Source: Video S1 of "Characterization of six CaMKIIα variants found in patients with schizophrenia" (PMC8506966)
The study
The authors take six variants of the kinase CaMKIIα found in patients and test them for subunit assembly, binding to the NMDA receptor subunit GluN2B, synaptic localization, autophosphorylation, activity and expression.

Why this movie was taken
It is the wild-type reference for a light-induced co-clustering (LINC) assay of whether CaMKII subunits interact. Living HEK293 cells were transiently transfected with GFP-CaMKII wild type (green), CIBN-mCherry-CaMKII wild type (red; the bait) and untagged CRY2olig (not visible). Overlap of green and red appears yellow. By design, blue light (488 nm) makes CRY2olig self-associate and bind CIBN, so it acts on the bait; GFP-CaMKII has no light-sensitive tag. Cells were imaged at 32°C; the methods describe deconvolved z stacks shown as maximum projections. Single merged panel, 10 frames. The frame interval and scale are not given; for analysis, images were taken 1 min after the first blue-light exposure.

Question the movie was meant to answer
After blue light, does the distribution of the red bait change, and does that of the green GFP-CaMKII change with it or not, in which cells and where?

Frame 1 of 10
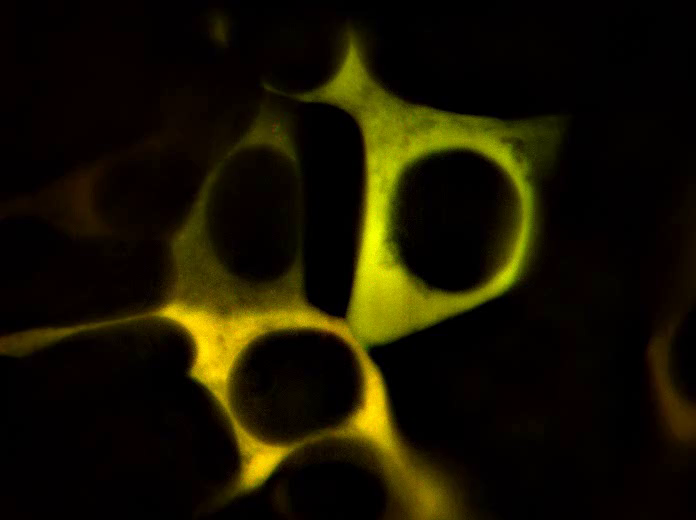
CaMKIIα normally assembles through its C-terminal hub domains into a holoenzyme of about twelve kinase subunits. These HEK293 cells probably build mixed holoenzymes containing both GFP-CaMKII and the CIBN-mCherry-CaMKII bait, and the assay tests that association. Blue light should make unseen CRY2olig oligomerize and capture CIBN, crosslinking bait-containing holoenzymes into clusters. GFP-CaMKII, which has no light-sensitive tag, should follow only if it is bound to the bait, directly or within the same holoenzyme.

At this point the kinase is still dispersed: both labels fill the cytoplasm almost smoothly. The one exception is a small group of fine specks at the narrow end of the weakly expressing cell, bait and GFP interleaved, perhaps an early mobile cluster caught at several depths of the projected stack. The large round nuclei are nearly empty, as expected for an assembly too big to diffuse through nuclear pores, and small dark patches in the cytosol are probably organelles that exclude it. Overlap here shows only a shared compartment, not binding.

Transfection has given each cell its own mix. The large cell on one side of the cell-free gap, called GFP-rich here, has the highest share of GFP-CaMKII, yet its bait signal is more than twice that of the weakly expressing neighbour. The bright cell below has more of both labels and proportionally more bait, and the faint outlying cells show mainly bait with some GFP. Since exciting GFP also activates CRY2olig, this frame probably catches the system at light onset.

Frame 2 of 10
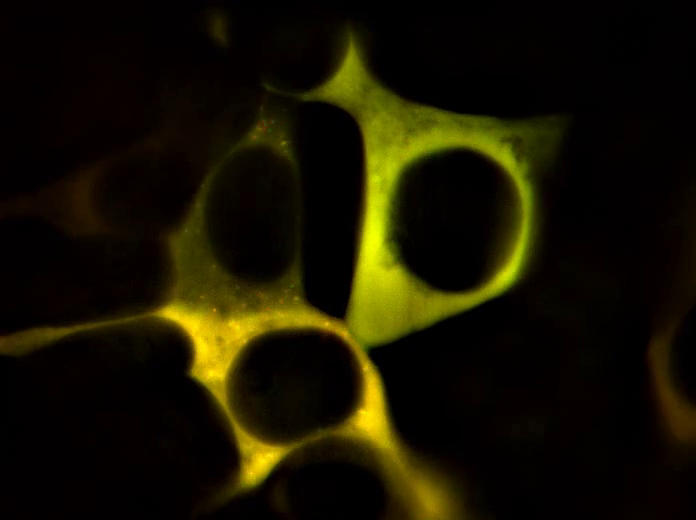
CRY2olig has probably begun crosslinking bait-containing holoenzymes, because the bait is now gathering into tiny clusters. They are clearest in the weakly expressing cell, scattered through the cytoplasm on both sides of its nucleus, and a few brighter spots also stand out in the bait-rich cell below. At the weak cell's narrow end, discrete spots now sit beside a group of fine interleaved specks like the one in frame 1.

Some spots carry both labels, the first hint that GFP-CaMKII is following the bait. Others look mainly bait or mainly GFP, perhaps because small clusters move between the two exposures and between the depths that are projected together, so co-recruitment is not yet secure. Most kinase is still diffuse.

The GFP-rich cell remains smooth, and the faint outlying cells show no clear clusters. The GFP-rich cell has far more bait signal than the weak cell, so bait shortage is an unlikely reason for its lag. Too little CRY2olig, which is unseen here, is a better guess; CRY2 clustering is known to be faster and more efficient at higher CRY2 concentration (PMC5482817). The weak cell's low diffuse background also makes small clusters easier to see.

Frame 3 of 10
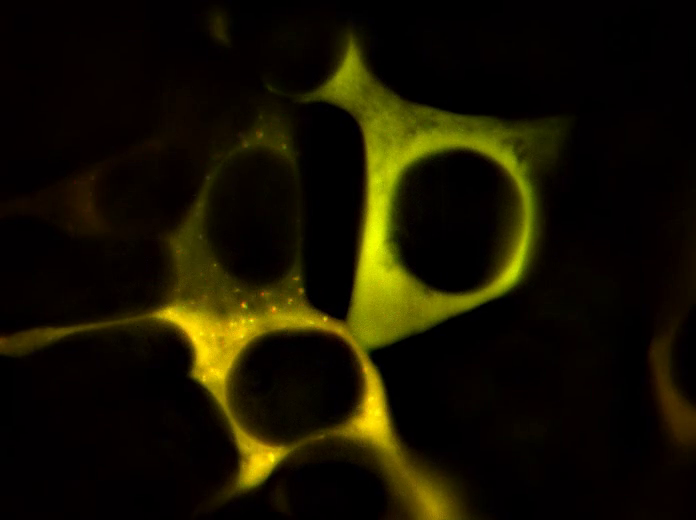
The bait clusters are growing, and GFP-CaMKII is now more convincingly going with them. In the weakly expressing cell, the fine specks of the previous frame have given way to brighter, better separated puncta, mostly in the cytoplasm between its nucleus and the bait-rich cell, with a few beyond the other end of the nucleus. Light-activated CRY2olig is probably adding bait-containing holoenzymes and joining small clusters into larger ones; with roughly twelve subunits, each holoenzyme can offer several CIBN handles for crosslinking.

Several puncta carry both labels, some as closely paired bait and GFP spots. That pairing fits clusters moving between exposures, as suggested earlier, and favours co-recruitment, although much kinase in this cell is still diffuse.

The bait-rich cell also has more distinct bright spots around its nucleus, partly hidden by its strong diffuse pool, and the faint outlying cell beside the weak one shows its first very faint specks. The GFP-rich cell remains smooth, so blue light alone is not clustering GFP-CaMKII there.

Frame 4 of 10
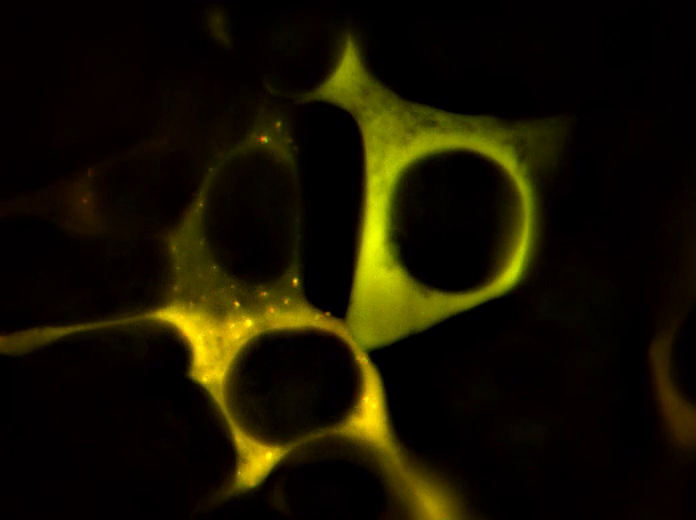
The clusters are now consolidating rather than simply multiplying. At the narrow end of the weakly expressing cell, a few modest spots have given way to two brighter puncta, and another bright one now sits beside the nucleus facing the cell-free gap. Small clusters have probably collided and been held together by multivalent CRY2olig–CIBN links, though holoenzymes joining from the cytosol could also brighten them, and single puncta cannot be followed securely between frames.

GFP-CaMKII remains with the bait: the brightest puncta carry both labels, overlapping or slightly offset. That is what mixed holoenzymes would give, while the remaining haze shows that much kinase is still unclustered.

In the bait-rich cell, discrete spots stand out a little more beside the nucleus. In the faint outlying cell next to the weak one, the first faint specks have been followed by two clearer spots. They look mainly bait, but GFP-CaMKII rises at them too, roughly in keeping with that cell's small GFP share. The GFP-rich cell is still smooth.

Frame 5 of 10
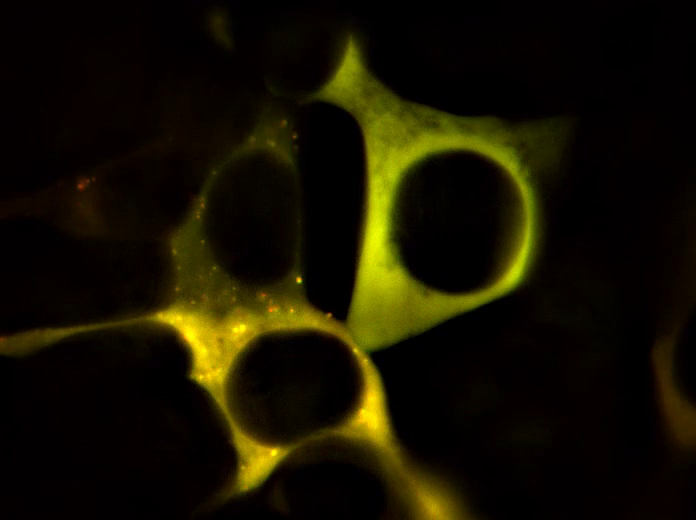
The bait clusters are still mobile and reorganizing, and clustering is now clear in a cell with little GFP-CaMKII. In the faint outlying cell beside the weakly expressing one, a bright cluster with smaller neighbours has formed where only small specks were before. CRY2olig can therefore gather bait at low expression. The cluster looks mainly bait, but GFP-CaMKII is gathered with it, at a GFP share only slightly below that of this cell's diffuse kinase, so its weak GFP mostly reflects how little GFP-CaMKII the cell has to contribute.

In the weak cell, the punctum beside the nucleus facing the gap remains bright and carries both labels, slightly offset, so GFP-CaMKII is still travelling with the bait. The brightest punctum at the narrow end has given way to several fainter specks, by moving, leaving the imaged depth or breaking up, so the consolidation I described there was not steady.

The bait-rich cell keeps its perinuclear spots, which carry both labels, above a strong diffuse pool. The GFP-rich cell remains smooth. Its bait signal is well above that of the cells that do cluster weakly, so it more probably lacks CRY2olig than bait.

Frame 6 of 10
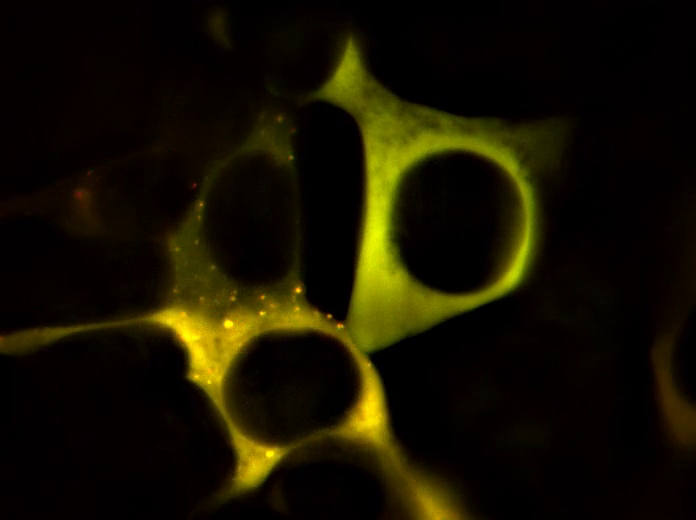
Clusters in the bait-rich cell now look more compact, and GFP-CaMKII is clearly part of them. Just outside its nucleus, on the side facing the weakly expressing cell, two touching spots have given way to one round, bright punctum carrying both labels. The two probably coalesced through CRY2olig–CIBN crosslinks, though one could have moved away. The punctum on the opposite side of the nucleus persists and looks larger, while the strong diffuse pool shows no obvious depletion.

Between the two nuclei, the loose, mainly bait specks have been replaced by discrete puncta, most with both labels, and more now line the edge by the gap. This strengthens the case for mixed holoenzymes bringing GFP-CaMKII along with the bait.

In the faint outlying cell, the bait cluster is dimmer and more diffuse, perhaps because it shifted out of focus, and another bait speck lies near the weak cell. The GFP-rich cell stays smooth, so clustering still depends on the cell.

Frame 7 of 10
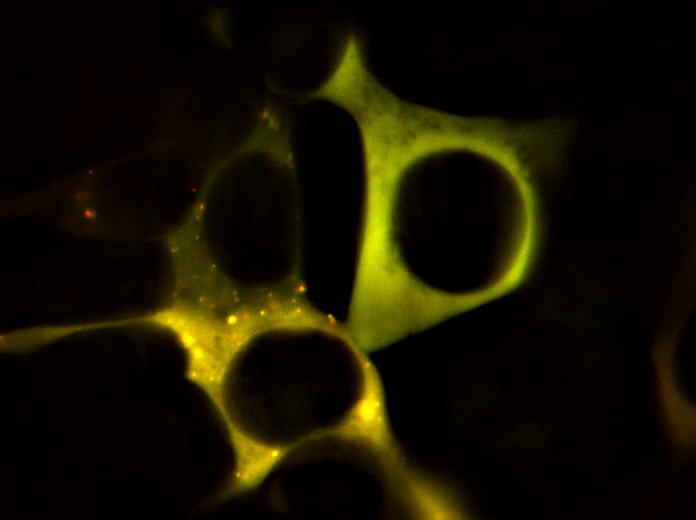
CRY2olig crosslinking now appears to be building larger assemblies in the bait-rich cell. Beside its nucleus, on the flank away from the long process, a diffuse bright area has condensed into a compact patch several times wider than a punctum, with small puncta next to it. The patch carries both labels, as expected if GFP-CaMKII is held in the same holoenzymes as the bait, although a local pile-up of clusters at different depths could look similar. Along the edge near the base of the long process, a continuous bright band has likewise separated into two rounded patches, again with both labels.

The round punctum facing the weak cell persists, so it is fairly stable, but the one across the nucleus looks smaller, so the growth I noted there was not sustained.

In the outlying cell, the soft bait patch of the previous frame is still there but fainter, while a much brighter, compact cluster now sits apart from it in the same cytoplasm. It carries some GFP as well as bait, and may have grown from the patch or drifted in from another depth. In the weak cell, brighter puncta with both labels regroup at the narrow end. The GFP-rich cell remains smooth.

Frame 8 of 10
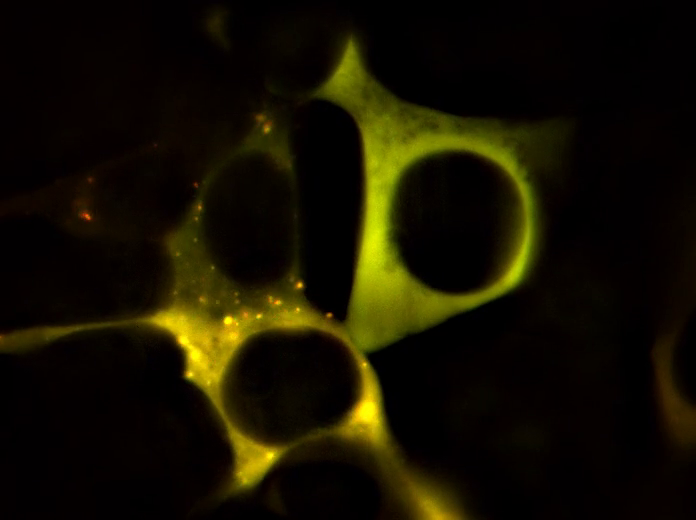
Clustering now looks more like slow rearrangement than new onset: the cells that had clusters keep them, and their larger assemblies hold together. In the bait-rich cell, the patch beside the nucleus persists with both labels, so it is not a fleeting pile-up. The small puncta next to it are no longer distinct, either absorbed by it or moved out of view. The two rounded patches on the edge near the base of the long process also persist, and a punctum at that edge's far corner is brightening. The round punctum facing the weak cell also stays bright, as expected if many CRY2olig–CIBN links hold its holoenzymes together.

Smaller clusters remain mobile. Between the two nuclei, a faint, loose group has been replaced by brighter, closely spaced puncta, while a touching pair at the gap edge now appears as one spot carrying both labels, through merging or loss of one partner. Brighter puncta with both labels also gather at the weak cell's narrow end, so GFP-CaMKII is still accompanying the bait. The outlying cell's compact cluster also stays put and now carries GFP more clearly.

Substantial diffuse kinase remains, and the GFP-rich cell is still smooth.

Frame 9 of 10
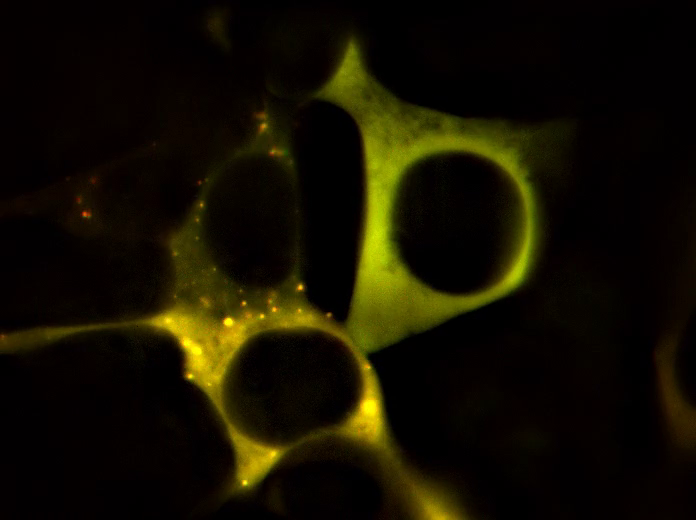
New and existing clusters in the bait-rich cell are still concentrating kinase. At its lower tip, on the far side of the nucleus from the weak cell, a faint spot has become a bright, discrete punctum with both labels. The two rounded assemblies near the base of the long process look more sharply bounded, the punctum at their far corner is brighter, and the large perinuclear patch looks rounder. Multivalent CRY2olig–CIBN links are probably drawing neighbouring clusters together, although this frame is dimmer and noisier, so a small focus shift could also sharpen them. These assemblies carry both labels, so GFP-CaMKII remains with the bait.

In the weak cell, smaller clusters keep moving. The closely spaced group between the two nuclei has spread into separate puncta, so those clusters had not fused. An elongated cluster has appeared beside the nucleus toward the narrow end, with bait and GFP drawn out in line, as a cluster moving during acquisition would look. The round punctum facing this cell stays put, perhaps because larger assemblies diffuse slowly.

In the outlying cell, the soft patch beside the main cluster has given way to a distinct smaller spot, and the main cluster still carries GFP along with its bait. The GFP-rich cell remains smooth, so it still gives no evidence about co-recruitment.

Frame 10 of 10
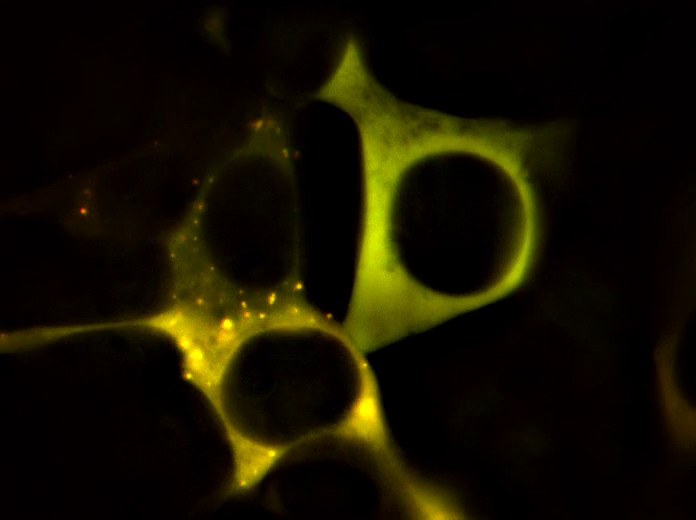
The crosslinked kinase network ends the movie still rearranging, with GFP-CaMKII still following the bait. Between the two nuclei, a loose group in the weak cell has given way to a bright elongated cluster carrying both labels, with a smaller touching pair nearby. CRY2olig–CIBN links are probably joining neighbouring clusters, although they could simply have drifted together.

Near the narrow end, the elongated cluster beside the nucleus has been replaced by a smaller, compact one, and the pair at the tip by one bright cluster with two small specks, so small assemblies still move, merge or come apart. The bait-rich cell keeps its round punctum, edge assemblies and perinuclear patch, but the patch no longer looks as round, and the new punctum at its lower tip is dimmer. The outlying cell keeps one bright cluster and a dimmer neighbour, both with GFP as well as bait.

Overall, wild-type GFP-CaMKII co-clusters in all three cells where bait clusters are clear, including the one with little GFP to offer, supporting subunit association, probably within mixed holoenzymes. Much kinase remains diffuse, and the GFP-rich cell never responded despite its ample bait, for reasons this movie cannot settle.

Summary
CaMKIIα subunits normally assemble through their hub domains into holoenzymes of about twelve (12 and 14 coexist, PMC11199487), so these cells probably build mixed holoenzymes of GFP-CaMKII and bait. Unseen CRY2olig should crosslink them under blue light by capturing CIBN on the bait (PMC11088445). The frame interval is unknown, so times are frame numbers.

In frame 1, both labels are almost smoothly dispersed in the cytoplasm and largely excluded from nuclei, apart from a few specks at one end of the weak cell. Tiny clusters appear in frame 2 in the weakly expressing and bait-rich cells, and by frame 3 the weak cell has distinct puncta, several carrying both labels. In frames 4–6 clusters brighten, move and regroup. The faint outlying cell shows first specks in frame 3 and a clear cluster by frame 5. A round punctum is established in the bait-rich cell by frame 6. From frame 7, larger perinuclear and edge assemblies stand out there and persist, while smaller puncta keep rearranging. Much kinase stays diffuse, and the GFP-rich cell remains smooth throughout.

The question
The bait redistributes from diffuse to clustered, and GFP-CaMKII changes with it in three cells. In the weakly expressing cell, puncta with both labels lie around the nucleus, especially toward the bait-rich cell, from frame 3 onward. In the bait-rich cell, they form beside the nucleus and along the edge, most clearly in frames 6–10. In the faint outlying cell, clusters look mainly bait but also gather GFP: in frame 10 the GFP signal concentrated there is about 0.4–0.5 of the bait signal, close to that cell's diffuse ratio of about 0.5. The GFP-rich cell clusters neither.

The movie answers clearly that co-clustering occurs, but only partly why. Bait bleeding into the GFP channel is an unlikely explanation: in another movie of the same assay in this paper, bright bait puncta carry almost no extra GFP (about 0.03–0.07 of the bait signal), provided the settings match. Subunit association is supported, without separating direct binding from shared holoenzymes, and the movie lacks dark and bait-free controls.

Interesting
1. The GFP-rich cell never clusters. Its bait signal is more than twice the weak cell's, and its bait-to-GFP ratio only about 20% lower, so missing CRY2olig is a better guess than too little bait. The lack of response is clear, the cause is not. Tagging CRY2olig visibly and varying the bait-to-GFP ratio would test this.

2. Weak-cell puncta seem richer in bait than the diffuse kinase around them: the GFP-to-bait ratio is about 0.6–0.75 in puncta in late frames, against 0.9 for the diffuse pool. The diffuse pool shifts toward GFP by only about 4%, and parts of the non-clustering cell shift as much. Bait-rich holoenzymes may be captured preferentially, but display scaling or bleaching could contribute, so confidence is low. Separate raw channels, with bleaching measured in cells lacking CRY2olig, would distinguish these.

3. Large assemblies form at particular sites in the bait-rich cell while small puncta keep moving. They may grow by coalescence, or be anchored or trapped by organelles or the cell edge. Their persistence over frames 7–10 is fairly secure, the mechanism speculative. Faster volumetric imaging, organelle markers and FRAP would show whether they fuse, are tethered or exchange subunits.

